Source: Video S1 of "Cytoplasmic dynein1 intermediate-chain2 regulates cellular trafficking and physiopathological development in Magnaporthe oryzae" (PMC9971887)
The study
Cytoplasmic dynein is a motor that carries cargo along microtubules. The authors study one of its subunits, cytoplasmic dynein 1 intermediate chain 2 (MoDync1I2), in the fungus. They delete or overexpress its gene, tag the protein with GFP, and examine growth, spore formation, transport inside cells and infection of plants.

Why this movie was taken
It is part of the description of where the tagged protein is found at different stages of fungal development; this one shows vegetative hyphae. The text says the MoDync1I2-GFP fusion was put into the wild-type strain Guy11. Single panel, merged view: green is MoDync1I2-GFP, grey is the transmitted-light (DIC) image of the hyphae. A clock is printed in each frame, running from 0:00:00.170 to 0:05:00.181 (about 5 min); 31 frames, so about 10 s apart on average. Scale bar 10 µm. Video S2 is listed as the GFP-only view of vegetative hyphae.

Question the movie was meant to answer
Where is MoDync1I2-GFP in growing vegetative hyphae, and does its distribution change over time?

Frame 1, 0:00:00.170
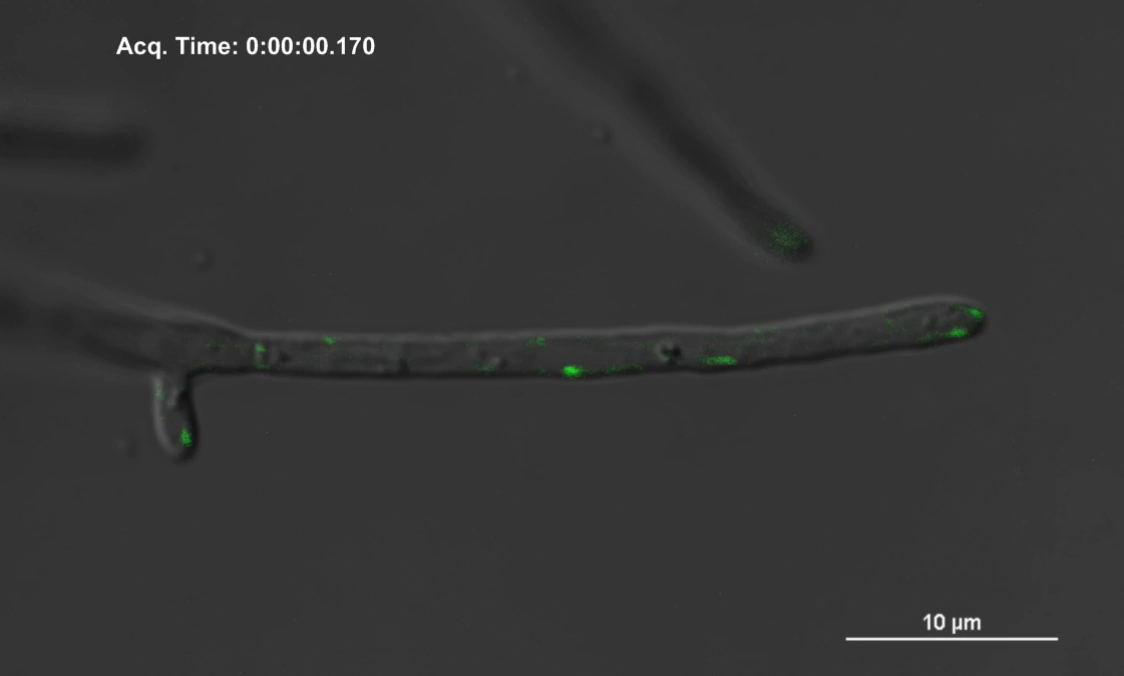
Each hypha is a walled tube that extends at its apex, so secretory vesicles must be carried forward while endosomes, nuclei and other cargo are moved and positioned behind. Microtubules running along the tube serve as tracks: kinesins mostly walk toward plus ends, dynein toward minus ends. The intermediate chain MoDync1I2 is not the motor domain itself; in dyneins generally it links the heavy chains to the light chains and to dynactin, which helps couple the motor to cargo. In other filamentous fungi, such as *Aspergillus* and *Ustilago*, dynein gathers at microtubule plus ends near the tip, poised to collect cargo for the return trip. The movie asks whether MoDync1I2-GFP sits in such places here, and whether it moves over five minutes.

At the start, MoDync1I2-GFP is concentrated in discrete patches rather than filling the cytoplasm evenly. Two lie at the apex of the main hypha, and others, some stretched along the cell axis, lie mostly near its sides. The short side branch has a patch near its tip, and the neighbouring hypha's out-of-focus tip carries a hazier cluster. Tip enrichment would fit plus-end accumulation, and the elongated patches may be dynein on microtubules or cargo, but neither is labelled and one frame cannot show movement.

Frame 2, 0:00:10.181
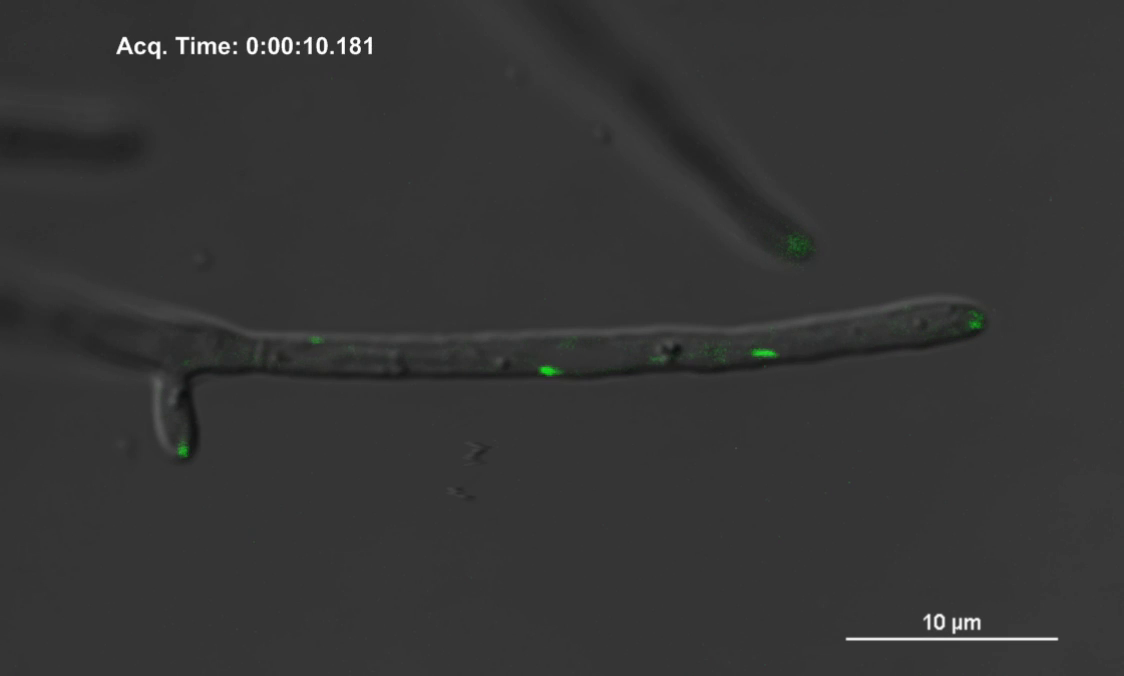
MoDync1I2-GFP is redistributing within ten seconds while the hypha's outline stays essentially the same, so the protein moves within the cell instead of being carried by tip growth. If the brightest patches are the same ones as before, the one nearer the tip moved about 2 µm forward, while the one behind it moved about 1 µm back along the side of the hypha. A fainter spot near the hyphal base also shifted slightly rearward.

Such opposite movements fit dynein being carried both ways on microtubules, with kinesin or growing plus ends taking it forward. The net rates, about 0.1–0.2 µm/s, are well below the 1–2 µm/s typical of fungal dynein runs, so these could be slow or interrupted transport, plus-end growth, or cargo drifting. At this sampling, patches could also have been replaced or changed focus.

At the apex, the two patches have become one compact cluster, and the side branch's patch now sits closer to its tip. Tip enrichment therefore persists while its arrangement changes.

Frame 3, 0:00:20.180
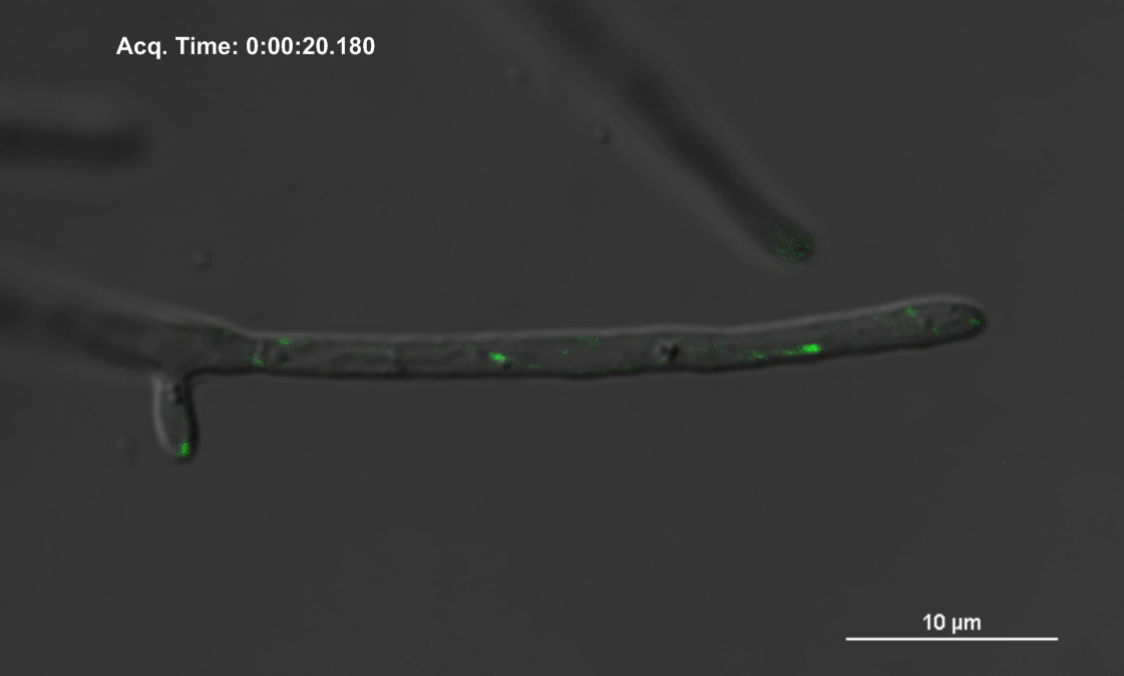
MoDync1I2-GFP keeps travelling both ways along the main hypha. If identities hold, the forward patch advances about another 2 µm, now with a fainter tail behind it, while the rearward one retreats about 2.4 µm and moves in from the side. The faint basal spot also continues backward, about 1.5 µm, and a weak spot returns to the septum-like line. Repeating the same directions makes random drift less likely.

The forward rate, about 0.2 µm/s, suits a growing microtubule end better than a free motor run, and in *Aspergillus* dynein forms plus-end comets, which the bright front and tail resemble. It is, however, only about half the mean plus-end growth rate reported in *M. oryzae* hyphae, 0.44 µm/s (PMC10932144). The rearward patch could be a comet on an oppositely oriented microtubule, or slow or interrupted cargo transport.

Enrichment at the main apex, which I called persistent, has mostly faded, while weaker spots appear about 2–3 µm behind it. Dynein may have left with cargo or a shrinking microtubule, or gone out of focus. The side branch keeps its bright tip patch, arguing against general bleaching.

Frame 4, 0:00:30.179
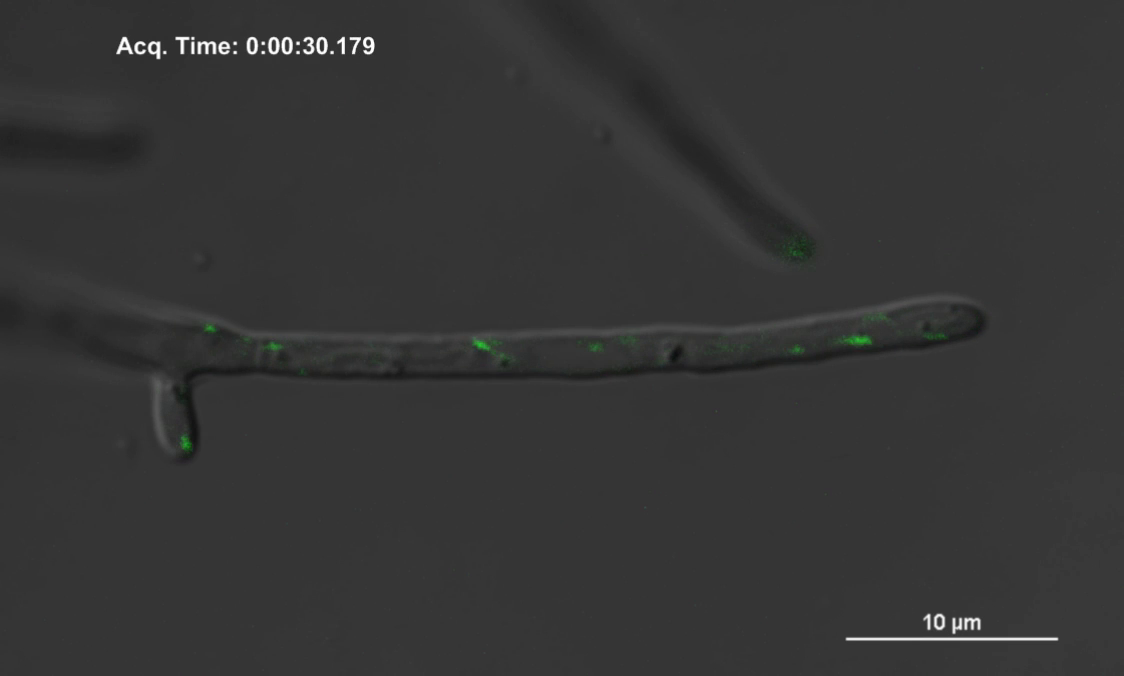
MoDync1I2-GFP moves tipward at a strikingly steady pace. The bright forward patch gains another 2.3 µm, its third step of about 2 µm, and the weaker patch behind it appears to follow at a similar speed, about 2.5–2.9 µm back. Interrupted cargo runs would probably give uneven steps, so this strengthens the plus-end comet reading, perhaps with a second microtubule growing along the same side. A slow cargo moving steadily would look the same.

The rearward patch is less regular: it retreats only about 0.8 µm while crossing obliquely toward the opposite side of the hypha, with fainter signal on its tipward side. It may be following a slanted track.

The main apex still lacks its earlier cluster, but patches now lie about 2.5 µm and 5 µm behind it. The side branch keeps its tip patch, so enrichment differs between tips. At the base, the faint spot that has retreated at every step is now within about 0.7 µm of the septum-like line, and another spot appears about 2 µm away on the parent side. Dynein may therefore be approaching the line from both compartments rather than crossing it.

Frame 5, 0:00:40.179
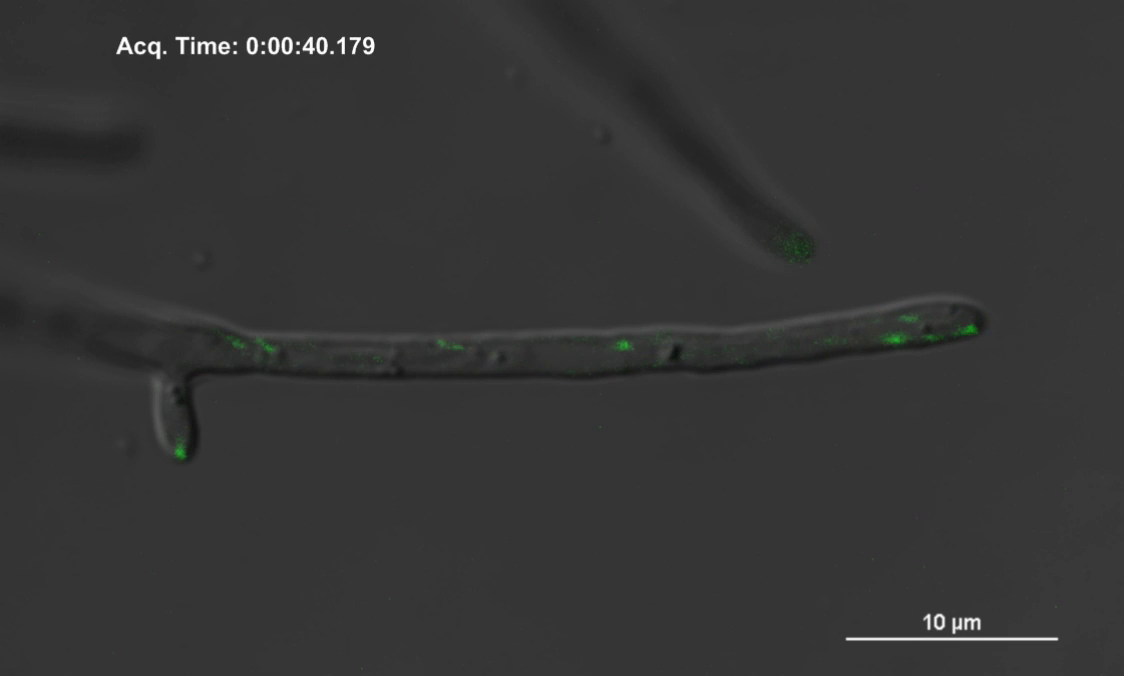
MoDync1I2-GFP has returned to the main apex, apparently by delivery from behind: the weak patch about 2.5 µm back seems to have moved 1.5 µm forward and brightened against the apical wall. The contrast I drew between the two tips was therefore temporary; tip enrichment in this hypha empties and refills within tens of seconds, while the side branch keeps its patch at the very tip.

If identities hold, four patches in the front part of the hypha, on both sides, advanced together by about 1.5–1.8 µm, including the bright one on its fourth such step. Granules in the same region stayed nearly still, which argues against bulk cytoplasmic flow. Several microtubules growing tipward at similar rates, each carrying dynein at its plus end, would explain this best, though microtubules remain unlabelled and slow kinesin-driven transport is possible.

Farther back, the rearward patch retreats another 1.7 µm and breaks into two dimmer spots. At the base, MoDync1I2 closes on the septum-like line from both sides: the parent-hypha spot moves about 1.4 µm toward it, while the apical-side spot reaches its edge. Opposite-directed movement therefore ends at the septal region as well as at the tip.

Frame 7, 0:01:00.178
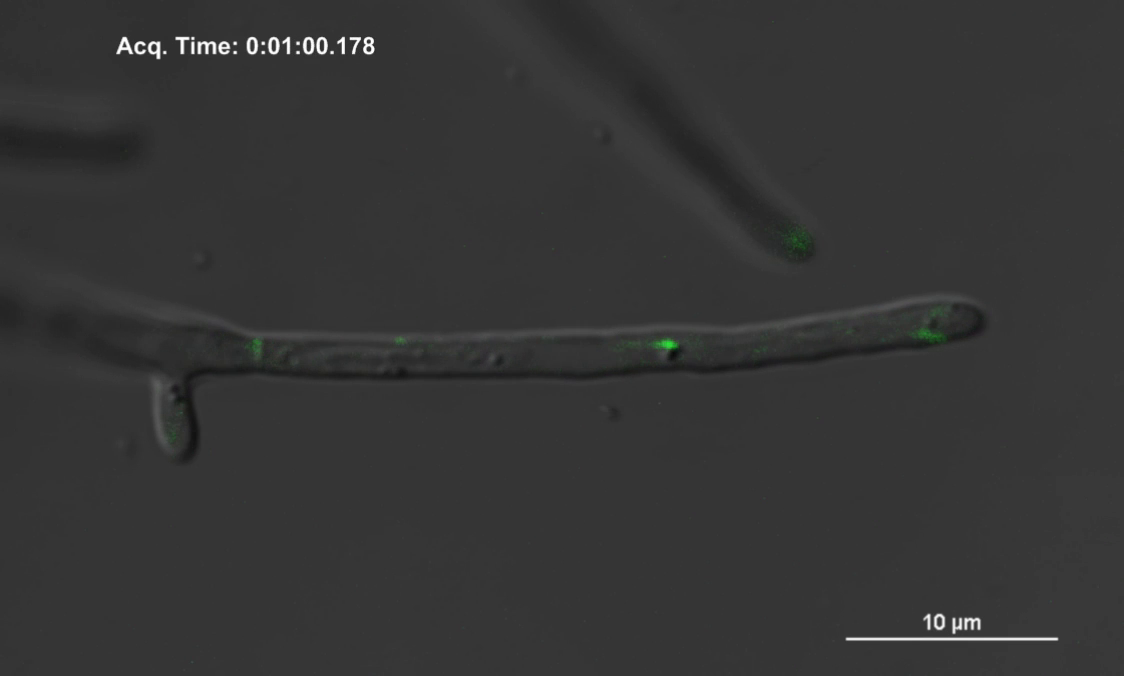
MoDync1I2-GFP leaves both hyphal ends during this interval. The main apex holds its compact patch for the first ten seconds, then loses it in the next ten, and the side branch's tip patch fades to faint specks at the same time. The side branch therefore does not keep its dynein either, although a slight focus shift could exaggerate a simultaneous loss. Bleaching is unlikely, because the mid-hypha patch brightens. The bright patch that has been advancing on the main apex slows to about 0.4 µm in one step and then gains 1.2 µm, ending as a streak about 2.5 µm from the tip, so a replacement may be on its way.

The mid-hypha patch, trailing a faint tail, advances about 1 µm per ten seconds to beside a stationary granule, as a slowly growing plus-end comet might. The rearward patch retreats about 2.3 µm overall and fades.

At the hyphal base, the two approaching patches meet at the septum-like line, giving its strongest signal so far, and then tighten into a narrow band on it. In *Aspergillus*, septa can anchor microtubule minus ends (PMC9802684), so dynein may be arriving there; plus ends growing toward the septum could also deliver it.

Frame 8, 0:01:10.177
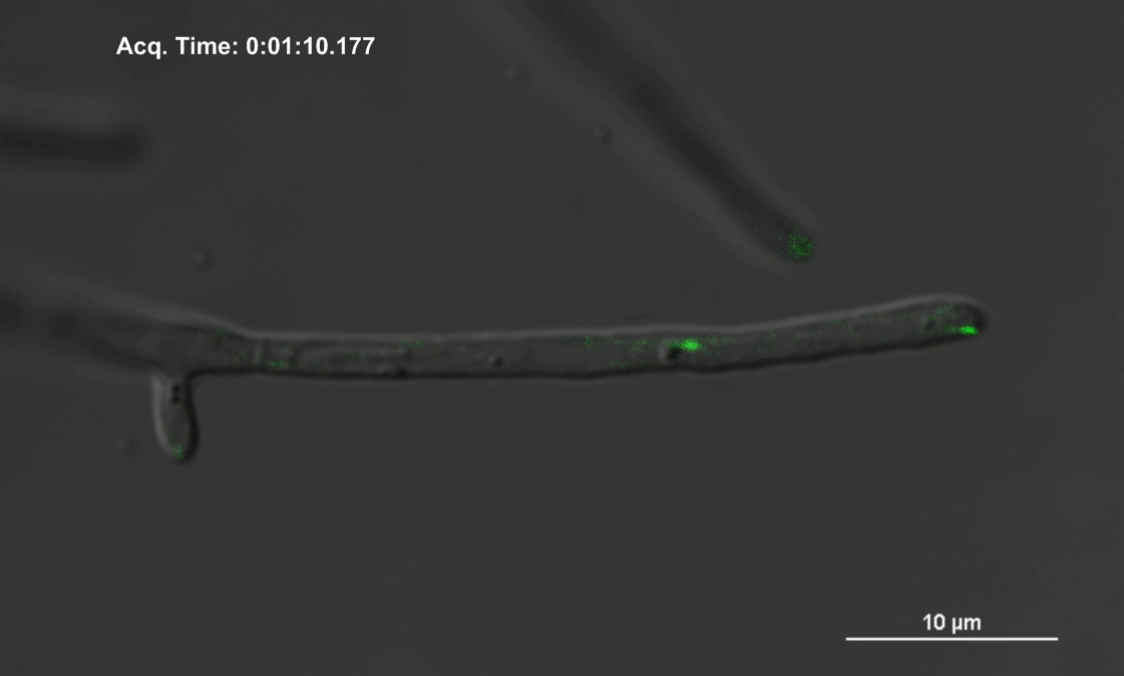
MoDync1I2-GFP refills the main apex from behind, as the last note anticipated. The streak along one side of the hypha, previously about 2.5 µm back, advances about 1.8 µm, becoming compact and bright against the wall just short of the tip. If identities hold, this is the bright forward patch seen at the start, which has now covered nearly 12 µm in 70 s along the same side, mostly at about 0.2 µm/s with one slow step. A single run of this length favours a persistently growing microtubule end, with the apex receiving dynein in pulses as successive ends arrive; slow kinesin-driven cargo could look the same. The gain in brightness may mean that dynein accumulates at the end, or that the patch came into focus.

The mid-hypha patch moves another 1.1 µm tipward, past the granule, which stays put, so the two are not travelling together. Its slower pace suggests that tracks or carriers differ within one hypha.

The band at the septum-like line has broken up, leaving faint specks nearby. Dynein's enrichment there lasted only some twenty to thirty seconds, which argues against stable anchorage. A weak spot returns to the side branch's tip.

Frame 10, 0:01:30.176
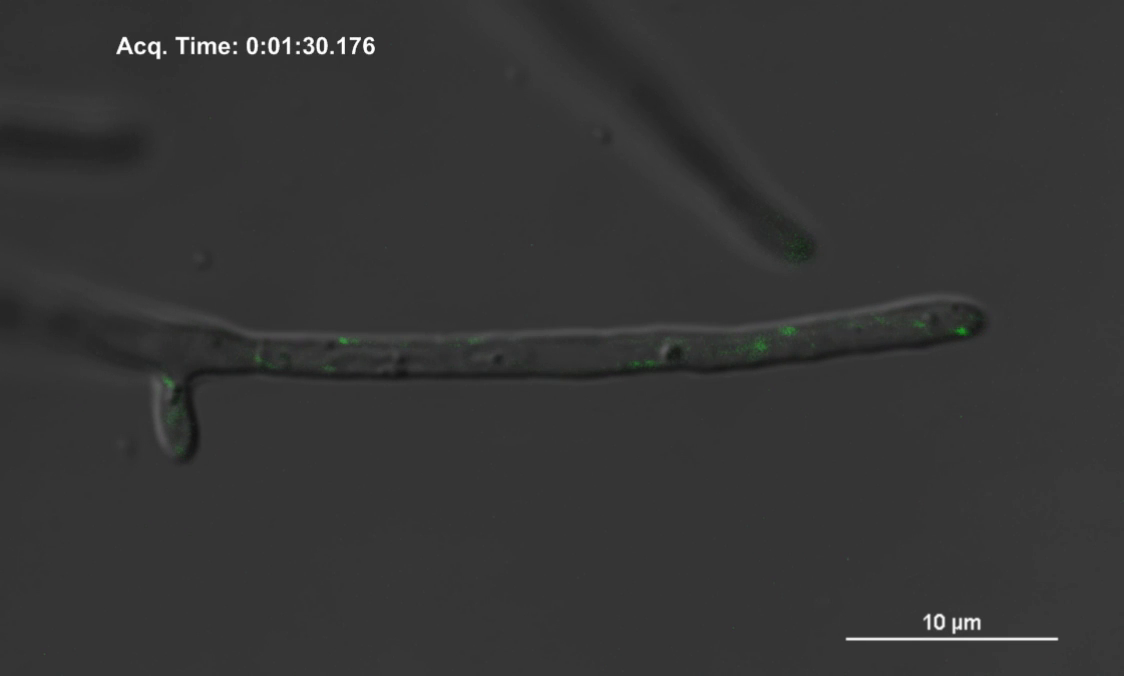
MoDync1I2-GFP keeps flowing tipward, now along two routes. The single mid-hypha patch is succeeded by two side by side, one central and one nearer the wall; it may have split, or a second may have come into focus. Both then advance about 2 µm in ten seconds, faster than the earlier 1 µm, so that slow pace was not fixed. Separate plus ends growing on neighbouring microtubules would explain this. A low-lying streak behind the granule stays put, so not all dynein is moving.

Rearward movement continues as well. A spot on the side wall in the basal half moves about 0.8 µm toward the septum-like line and brightens; it lies where the faded rearward patch would be at its former pace, so that run has probably not ended.

At the apex, the patch first presses about 0.4 µm closer to the tip, then dims and sits about 0.6 µm back, as expected if dynein leaves with cargo or its microtubule shrinks. Another patch, about 2 µm behind, has advanced 1.7 µm and may replace it.

Only a weak spot returns at the septum-like line. The side branch's tip spot fades, while dynein brightens at the branch's base after a faint spot there, so the branch may be receiving dynein from the parent hypha.

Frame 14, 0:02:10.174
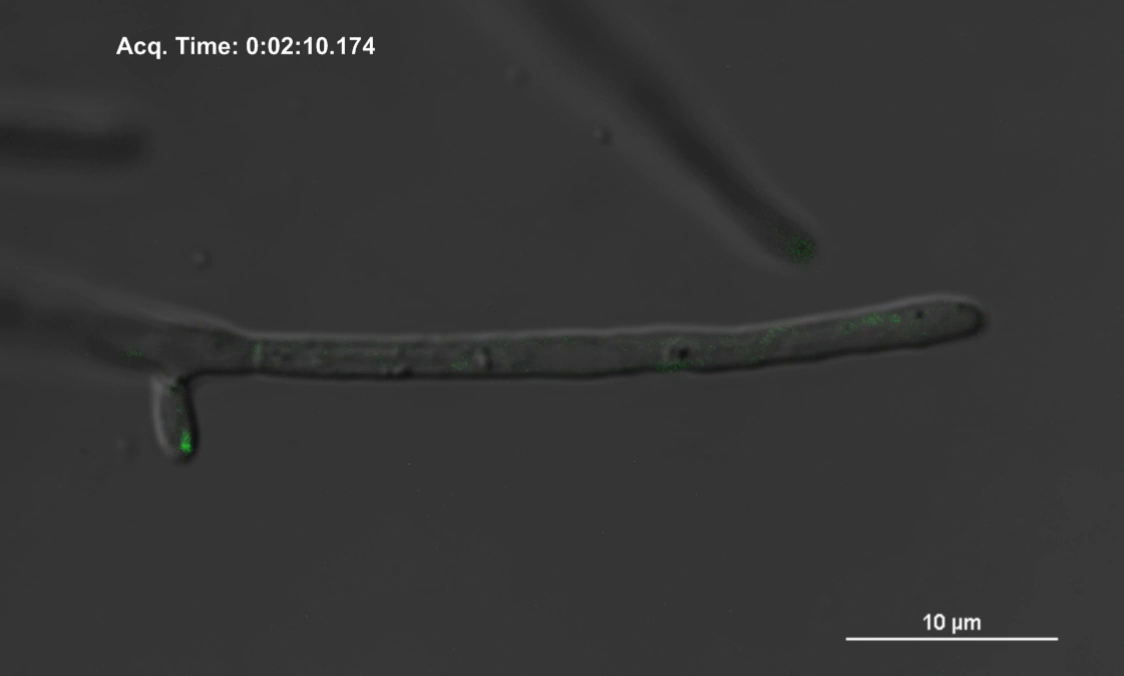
MoDync1I2-GFP completes another fill-and-empty cycle at the main apex, where the replacement I anticipated does arrive. The following patch probably advances about 1.6 µm in ten seconds, brightens behind the tip, then presses against the apical wall for ten to twenty seconds before vanishing. A pulse of this length fits plus-end arrival followed by dynein departure or microtubule shrinkage.

In mid-hypha, the two patches first become one oblique streak, then a chain of spots slanting from one wall to the other, and then largely disperse. They may share a slanted microtubule, which weakens my suggestion of separate tracks. The leading spot continues tipward at only about 0.5–1 µm per ten seconds before becoming diffuse, so the 2 µm pace was brief. The rearward spot in the basal half also proceeds, by about 1.1 and then 0.6 µm, to within about 2.5 µm of the septum-like line, where it is lost.

The side branch regains a bright tip patch, with a weaker spot partway along, soon after dynein appeared at its base, so it was probably resupplied from there. It keeps the patch for at least thirty seconds, independently of the main apex, which argues against bleaching. The hypha's walls and granules stay as sharp as before, so a large focus shift is unlikely, though dynein outside the thin optical section would be missed.

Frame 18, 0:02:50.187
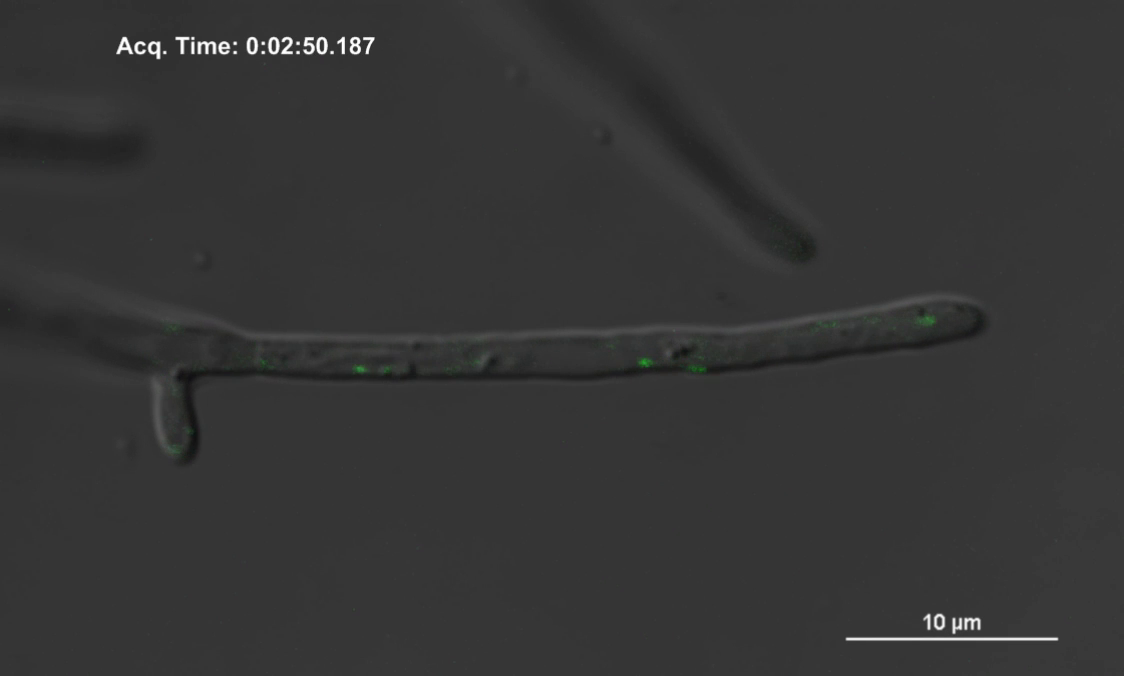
MoDync1I2-GFP now travels steadily rearward near the hyphal base. A faint patch brightens against the side wall and moves toward the septum-like line at about 0.8–1.6 µm per ten seconds, quickening slightly. This repeated, orderly retreat supports plus-end growth on oppositely oriented microtubules, although slow dynein-driven cargo would also fit. In mid-hypha, dynein ends in patches on either side of the granule, but their paths cannot be linked securely.

The side branch keeps its tip patch for ten seconds, then empties to scattered specks. Meanwhile, a faint spot in the parent hypha approaches the branch's base in small steps, so the branch may be resupplied from there. The main apex remains without a bright cluster throughout, but a patch brightens behind it and advances about 1 µm, ending roughly 3 µm from the tip.

At the septum-like line, the thin band persists, concentrates briefly at one edge and then disperses, again suggesting transient capture or delivery there.

